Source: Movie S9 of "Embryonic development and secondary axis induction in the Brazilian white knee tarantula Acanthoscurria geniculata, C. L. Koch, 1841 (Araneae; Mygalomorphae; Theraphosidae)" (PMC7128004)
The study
The author describes the development of this mygalomorph spider in fixed and live embryos, including time-lapse recording, and tests whether the embryos can be used for tissue and bead transplantation.

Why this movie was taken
It is part of the basic description of normal development. Two unmanipulated embryos are seen side by side from the side, via a 45-degree mirror, on a Zeiss AxioZoom.V16. They are glued to a dish membrane and covered with oil at room temperature (25 ± 2 °C). There is no fluorescent marker; the natural whitish and grey tones of the embryo are seen. In a similar side-view movie the paper says the shapes at the top of the frame are reflections from the oil surface; this probably applies here. Recording starts after the blastoderm has formed. Anterior is to the left. The printed clock runs from 0 to 5520 min, about 15 min per frame. Scale bar 1,000 µm (printed as 1.000 µm).

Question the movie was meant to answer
How do the surface and shape of the embryo change over this period in side view, where and when?

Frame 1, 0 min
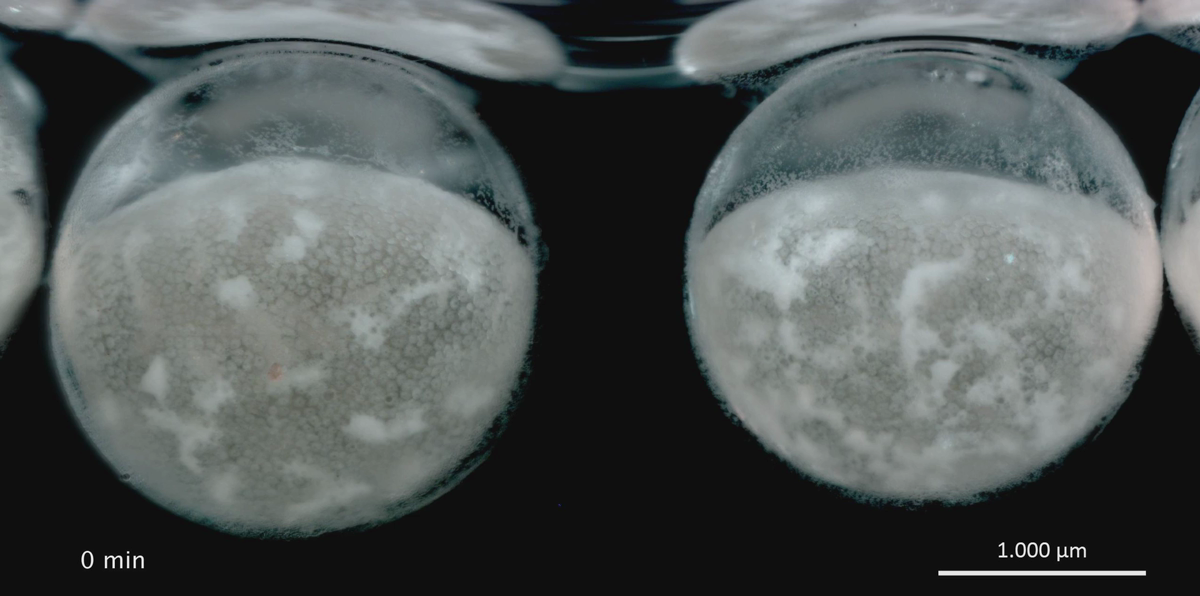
Each embryo is a yolk-rich spider egg about 2.3 mm across. A thin cellular blastoderm lies around the yolk, inside a transparent vitelline membrane and chorion. In other spiders, blastoderm cells gather on one side into a germ disc. A small group of cells there, the cumulus, moves and signals by BMP to set the dorsal side, and the disc then becomes a segmented germ band. The yolk feeds these tissues and is the mass over which they must spread and bend. With nothing manipulated, this movie asks when and where these rearrangements reshape a tarantula embryo seen from the side.

Both embryos are now at an early stage: no germ band, segment or limb bud is visible. Closely packed rounded polygons, roughly 50–60 µm wide, cover the flanks. They are most likely the blastoderm cells themselves: many have a small central spot, probably the nucleus with its cytoplasm, and in a related movie of this study similar polygons form as larger surface cells are progressively replaced by smaller ones. The irregular white patches differ between the embryos; they could be uneven yolk or groups of whitish cells, as marked in another movie of the study. A clear, probably fluid-filled perivitelline space separates the membrane from the embryo's flattened upper face. That face has a smoother, paler rim, which may mark cells gathering into a germ disc, but a surface seen edge-on could look similar.

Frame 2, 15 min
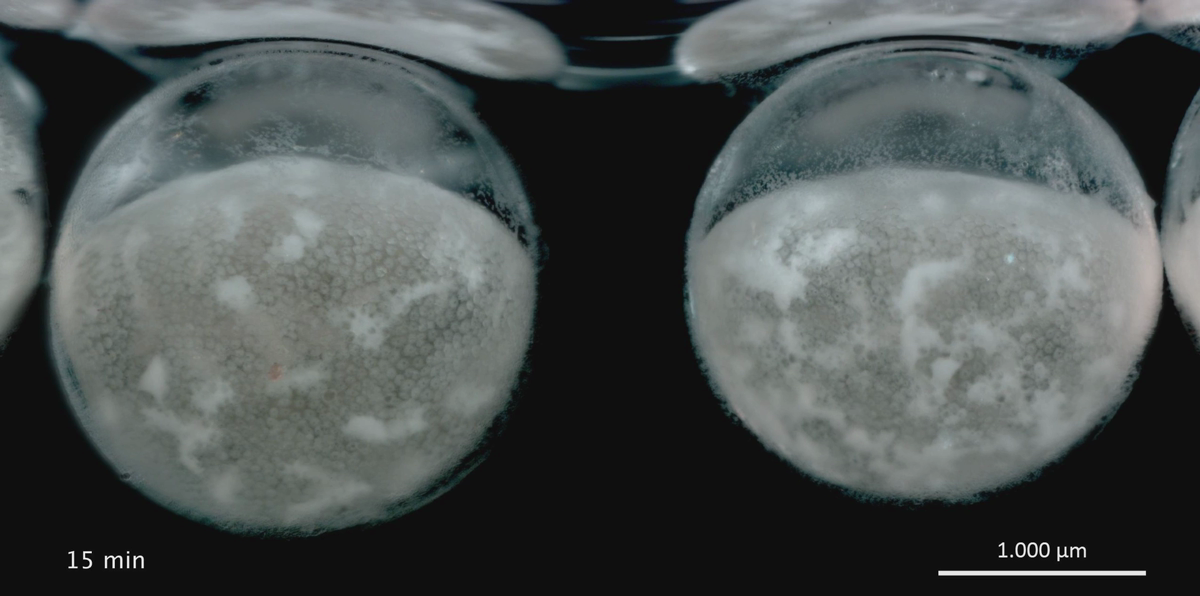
Neither embryo visibly reshapes in these 15 minutes. The white patches keep their positions and nearly all of their outlines, the flattened upper face keeps its contour, and the perivitelline space above it stays the same size. The polygons, probably blastoderm cells, shift by no more than about 2 µm, so the surface layer and the yolk beneath it are not flowing or contracting fast enough to displace the surface visibly within one frame interval. The slight fall in overall brightness affects both eggs alike and does not show cells dividing or moving.

This slow pace is expected, because in other spiders germ-disc formation takes hours. Cells may already be creeping toward the paler upper rim, but a shift this small cannot be told from focus or position noise in a single pair of frames, and cells within the pale rim itself are not resolved. The rim has not grown or sharpened, so whether it is an early germ disc remains open.

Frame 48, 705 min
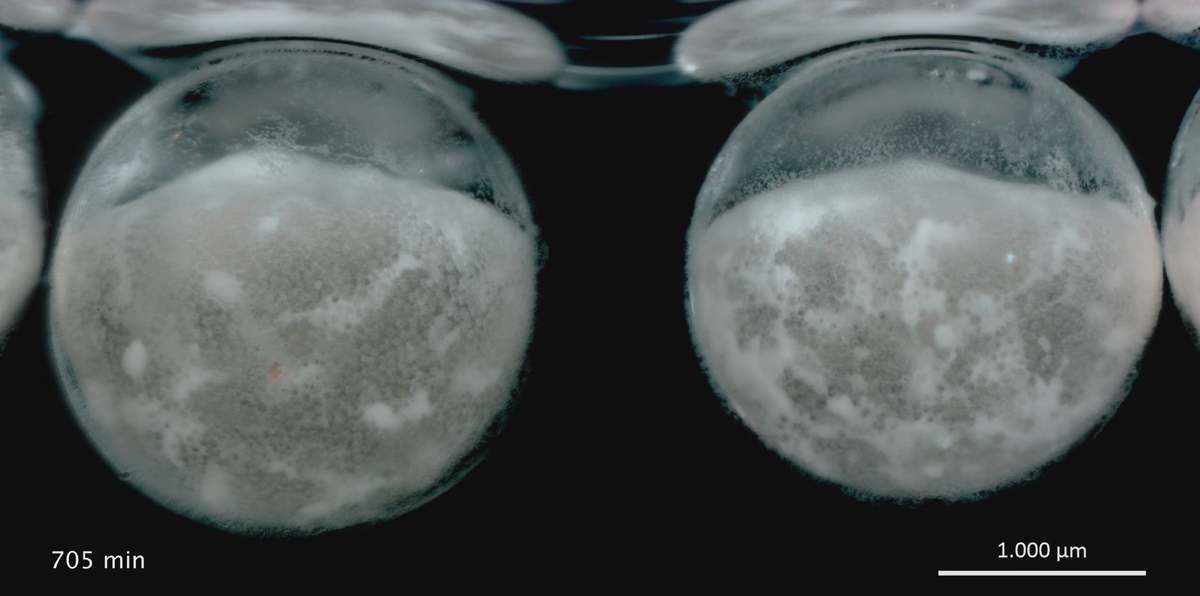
The blastoderm is probably gathering into a germ disc on the upper face of both embryos. This smooth dome has become a low peak near its middle, emerging gradually from about 240–360 min and clear by 585 min. The smooth, opaque rim has also deepened, and the cell outlines beneath it grow finer and fade. These changes make an early germ disc more likely than an edge-on effect. The peak may be the primary thickening, where cells pile up and from which other spiders form the cumulus, but no separate cumulus is visible.

The whole flank surface moves toward the disc in both embryos. In the right one it rises about 150–200 µm, fastest on the upper anterior flank; in the left, upper cells and patches shift about 80–130 µm anteriorly and about 100 µm toward the upper face, while a speck on the membrane stays put. Converging cells probably carry the patches with them, though contraction or settling of the yolk could contribute. In the right embryo, white patches also break up around dark round spots, probably individual yolk spheres being rearranged. The perivitelline space remains, and no segments are visible.

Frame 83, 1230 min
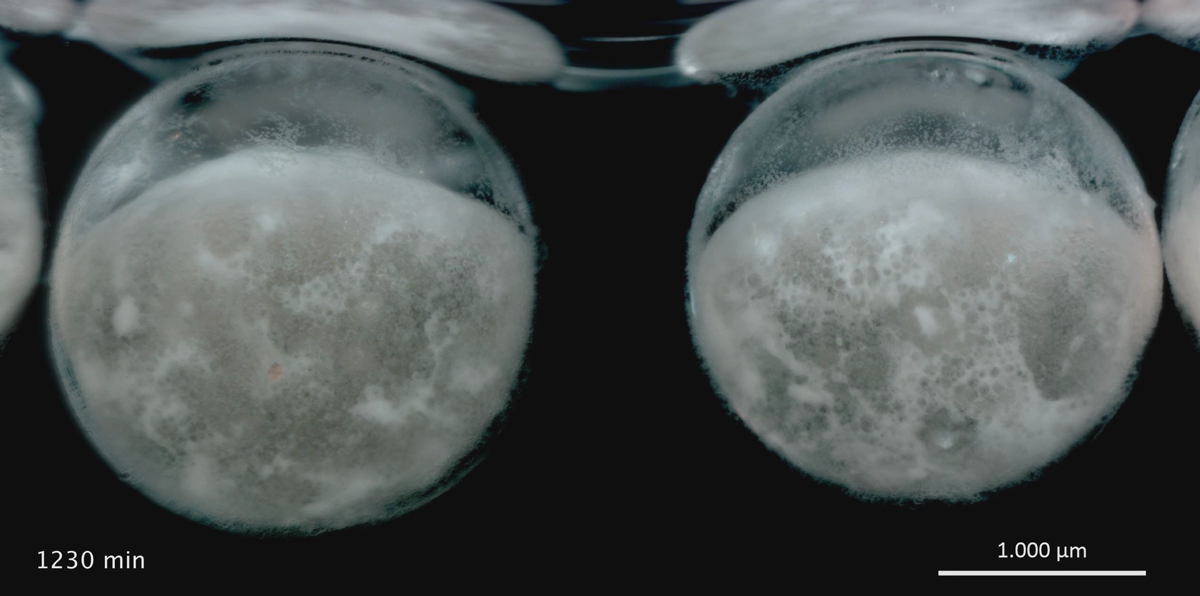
The peak is probably the cumulus, and in the right embryo it now leaves the centre of the germ disc. Between about 800 and 1100 min it slides some 400–500 µm toward the rim, roughly 100 µm per hour, on the side opposite the labelled anterior. By about 1150 min it has flattened at the posterior shoulder, leaving a smooth, rounder dome. The surface patches below shift slightly the other way, so rolling of the whole egg is an unlikely cause. In the spider Parasteatoda, the cumulus migrates beneath the disc epithelium to the rim, where its arrival opens the disc (PMC5574703); this movie shows only the travelling bulge. The left embryo's rise starts in the same direction but later and more slowly: from about 1000 min its posterior edge advances some 170 µm while the peak broadens into a flat top.

The yolk keeps rearranging: in the left embryo an oval patch rises about 200 µm, while in the right one white material increasingly surrounds dark spheres and a sharply bounded dark area forms on the flank. The right embryo's posterior shoulder also draws away from the membrane, consistent with contraction or tissue movement. No segments are visible.

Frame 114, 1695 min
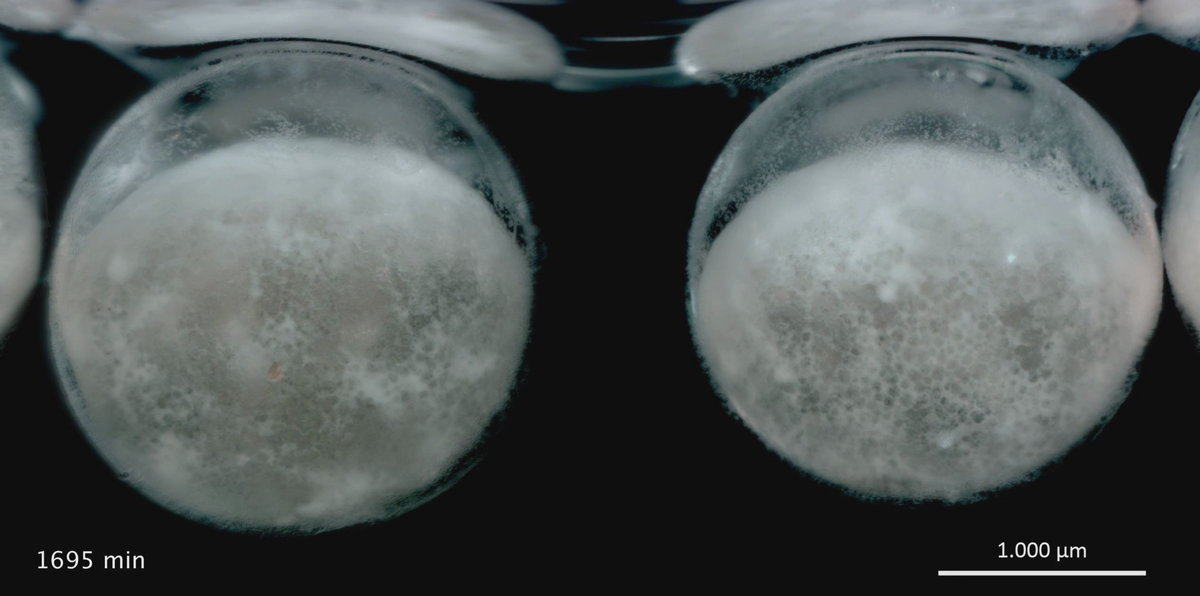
The left embryo's probable cumulus now appears to reach the germ-disc rim. The posterior edge of its bulge advances a further 300 µm or so until about 1500 min, away from the labelled anterior, forming a step in the contour at the posterior shoulder that smooths out by 1695 min. Its direction matches the right embryo's bulge, but it arrives several hours later and moves at roughly half the speed, so the pair are probably slightly out of step.

In both embryos the upper face becomes a rounder dome. In the right one, opaque tissue veils more of the upper flank, suggesting that the disc is spreading or thickening. In other spiders, cumulus arrival is followed by opening of the disc at the dorsal field, but no such opening is visible here.

The left flank still moves toward the disc, by about 80–150 µm on its upper part. The right flank now slides mainly anteriorly, about 110–160 µm, with less movement toward the disc; one white spot travels some 240 µm along this oblique path. The right embryo's dark area is progressively broken up as pale material and yolk spheres intermix, leaving a more even mosaic. No segments are visible.

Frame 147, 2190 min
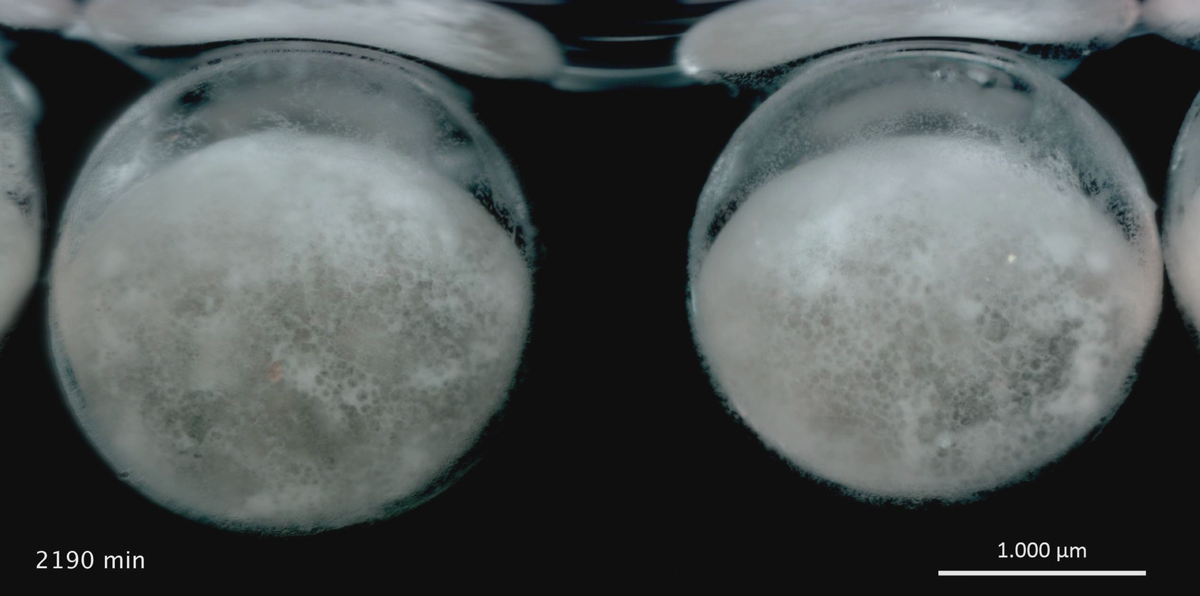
The surface layer of both embryos, or the yolk just beneath it, now streams anteriorly, away from the posterior side where each probable cumulus arrived. In the right embryo almost the whole flank slides about 300–430 µm in the same direction. Dark yolk-sphere clusters on its posterior half also descend about 130–170 µm, away from the disc, while the white patch below the disc drifts anteriorly without descending and new pale material enters from the posterior edge. In the left embryo the flank moves about 110–270 µm anteriorly, fastest on the posterior half, whose upper part also descends about 110 µm. Specks probably attached to the membranes stay put.

This replaces the earlier drift toward the disc. In other spiders, the disc opens at the dorsal field once the cumulus arrives and then changes into a germ band, which could push or drag the surface. But so much of the flank moves together that rotation of the embryo or its yolk inside the membrane fits at least as well; the descent limited to the posterior half leaves room for some spreading.

The domes rise slightly, and the veil spreads modestly over the right anterior flank. No dorsal field boundary or segment is visible, so opening remains an inference.

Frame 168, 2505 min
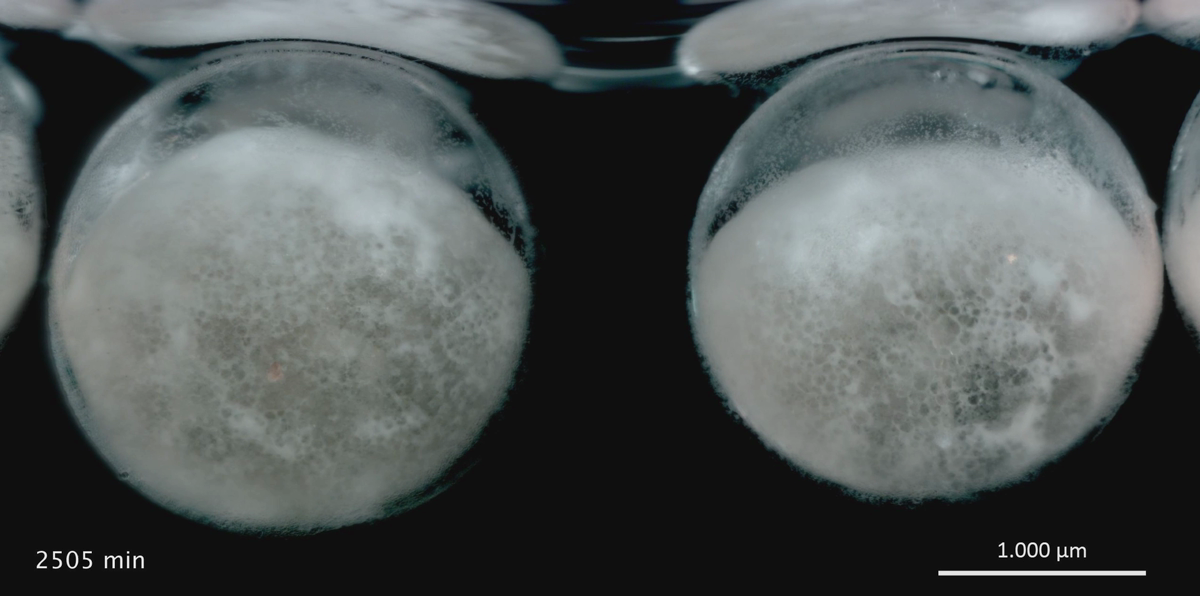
The surface layer, or the yolk just beneath it, keeps streaming anteriorly in both embryos, with a different tilt in each. In the right one, two white patches descend about 140–220 µm on the posterior flank, while the dark yolk-sphere cluster moves about 330 µm, mainly anteriorly, and another dark area enters from the posterior edge. In the left embryo nearly the whole flank travels along one diagonal, about 200 µm anteriorly and 200 µm away from the disc. Specks on the membranes stay fixed. Such uniform motion in the left embryo suits rotation of the yolk or embryo, though tissue changes at the germ disc could still drive it.

The disc face also changes shape. The right dome sinks and flattens by roughly 70 µm, while the left one grows lopsided, with its high point shifting anteriorly above a straighter posterior slope. Yolk spheres in the right posterior flank become sharply outlined from about 2400 min. Thinning tissue, as in an opening dorsal field, could expose them, but so could newly arriving large spheres. No boundary or segment is visible.

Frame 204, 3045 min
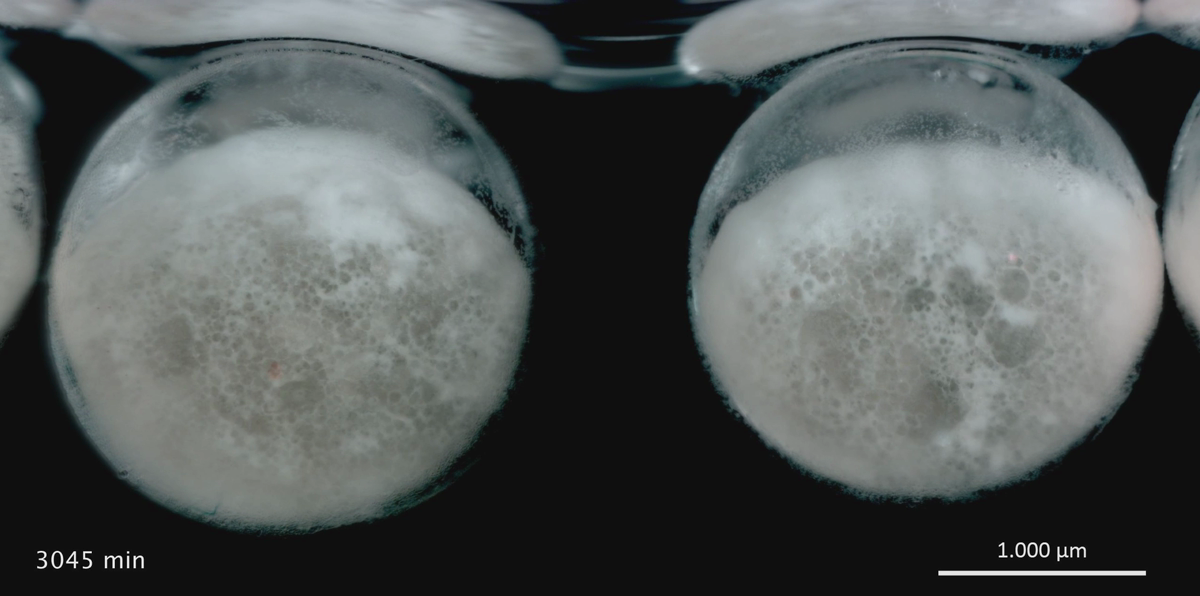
The right embryo's disc is probably becoming a germ band. Its veil draws back toward the upper face, especially on the anterior flank, leaving a thick cap above sharply outlined yolk spheres. Condensing tissue would explain this better than continued spreading. From about 2865–2955 min, faint alternating light and dark bands cross the cap, possibly the first segments, although uneven thickness or shallow folds could look similar. The left embryo shows no clear bands, in keeping with its earlier lag.

The yolk stream changes course. White patches in the right embryo travel about 300 µm anteriorly, descending until about 2775–2865 min and then rising about 100–150 µm, while the membrane speck stays fixed. Condensing tissue could pull the yolk upward, but internal yolk flow could contribute. The left upper patch also drifts anteriorly.

Large, smooth yolk bodies, some over 200 µm wide, now stand out in the right embryo, and its dark honeycomb gives way to a smoother area; spheres may be fusing, or large ones surfacing. An open dorsal field still cannot be confirmed.

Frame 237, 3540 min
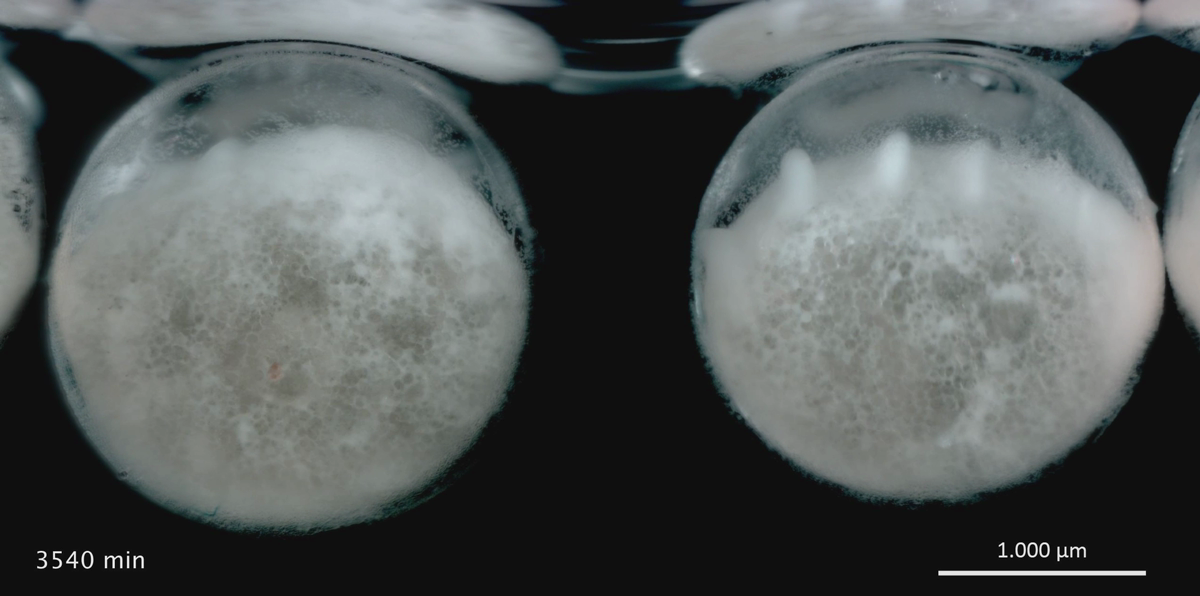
The right embryo's germ band is now sculpting its surface, with pale, upright ridges rising where the faint bands were. Small bumps show by 3210 min. By 3540 min the two anterior ridges project roughly 100–150 µm into the perivitelline space, about 450 µm apart, while a third, more posterior one is lower and later. This regular spacing strongly supports segmentation, making uneven thickness unlikely. Cells probably bulge outward within each segment while the grooves between them fold inward; the contour between ridges also sinks. These may be prosomal segments seen edge-on, but early limb buds cannot be excluded without a surface view.

The left embryo raises only a small bump on its anterior shoulder, around 3450–3540 min, consistent with its lag of several hours.

The yolk stream has slowed: the right embryo's white patch rises only about 100 µm. Its large yolk bodies lose their sharp outlines, perhaps by breaking up, sinking or being covered by spreading tissue. No dorsal field boundary is visible.

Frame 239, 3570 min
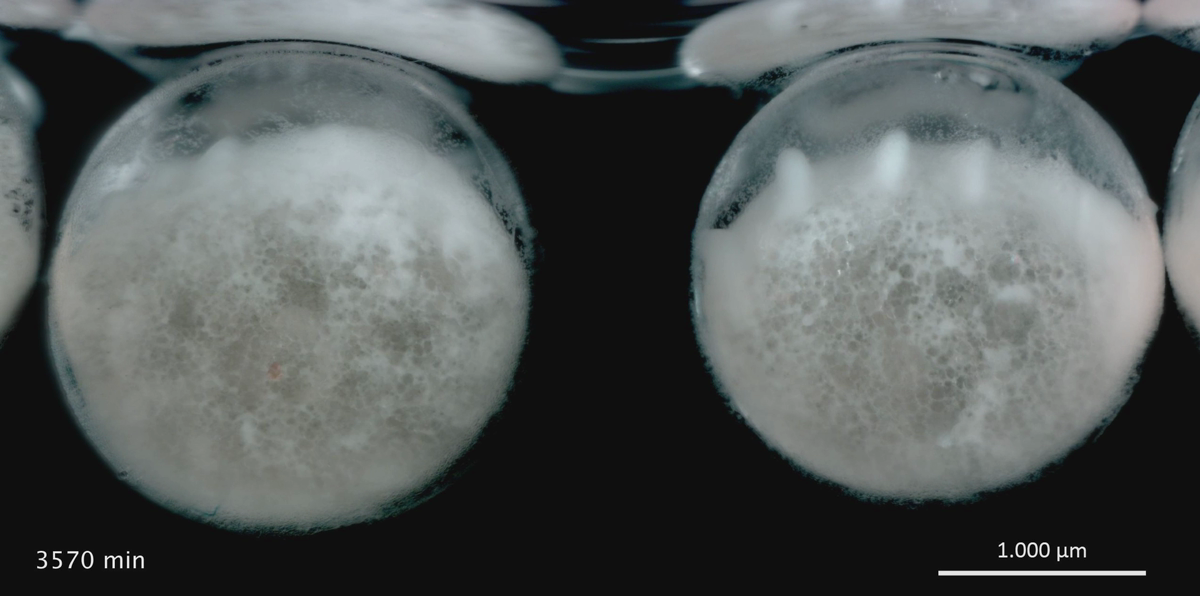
The right embryo's segmental ridges persist and hardly change in these 30 minutes. The two anterior ridges keep their height and their spacing of roughly 450–500 µm, and the third remains lower. Any anterior tilt of their tips is at most about 20 µm, too little to separate growth from a slight focus or position change. The ridges therefore build up over hours, which fits cells gradually accumulating or changing shape within each segment better than a rapid contraction. Whether they are segmental bulges or early limb buds stays open, because no tip has narrowed or separated from its base.

The left embryo's anterior bump is still single and low, so its lag continues. In both embryos the larger yolk patches stay essentially in place, although small spheres in the right flank change slightly in contrast. This agrees with the slowed yolk stream and shows no sudden pull by the germ band on the yolk.

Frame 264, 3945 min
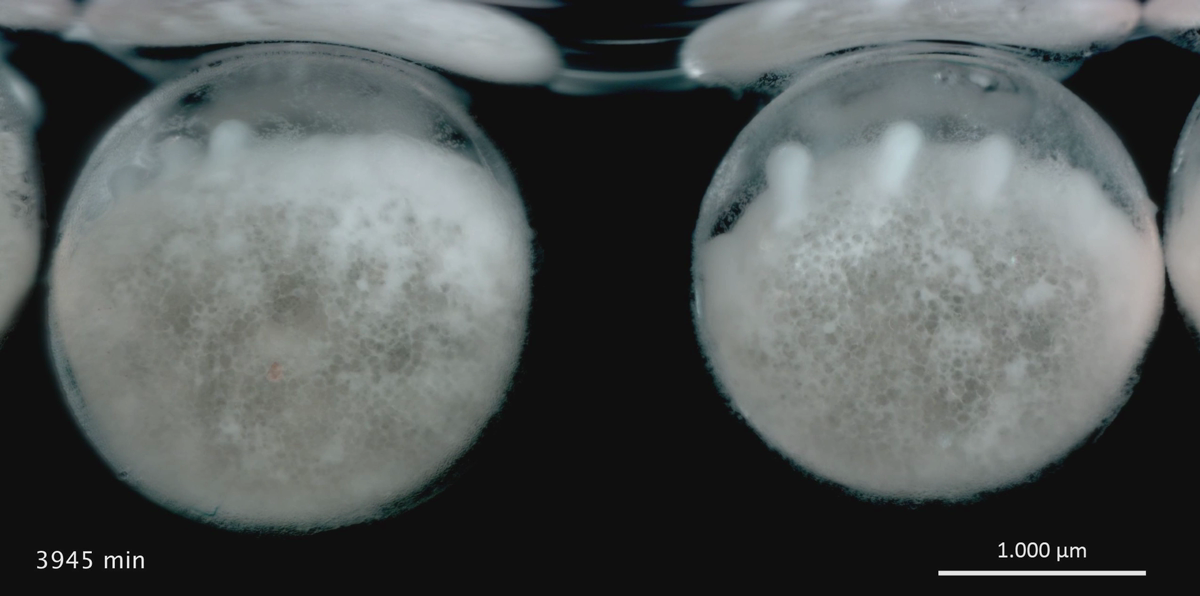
The left embryo now raises its own segmental projections, following the right one by several hours. Its single bump becomes a rounded knob by about 3690–3750 min and stands roughly 100 µm above the neighbouring contour by 3945 min. Two fainter, translucent lobes appear anterior to it, possibly further segments or limb buds lying out of focus.

In the right embryo the third ridge rises toward its neighbours, and the first acquires a broader, rounded tip above a narrower stalk. This makes early limb buds more plausible, although segments seen edge-on remain possible. The first two tips separate from about 480 to 560 µm, the next pair only slightly; the germ band is probably lengthening, though splaying of the ridges would look similar.

The left posterior shoulder swells against its membrane and closes most of the gap there, while the crest flattens, so tissue or yolk is being redistributed. In the right embryo the yolk stream reverses: the flank now drifts posteriorly by about 70–150 µm and slightly away from the ridges, while the lower white patch disperses into an even mosaic of yolk spheres. The cause is not shown; the growing germ band may displace the yolk.

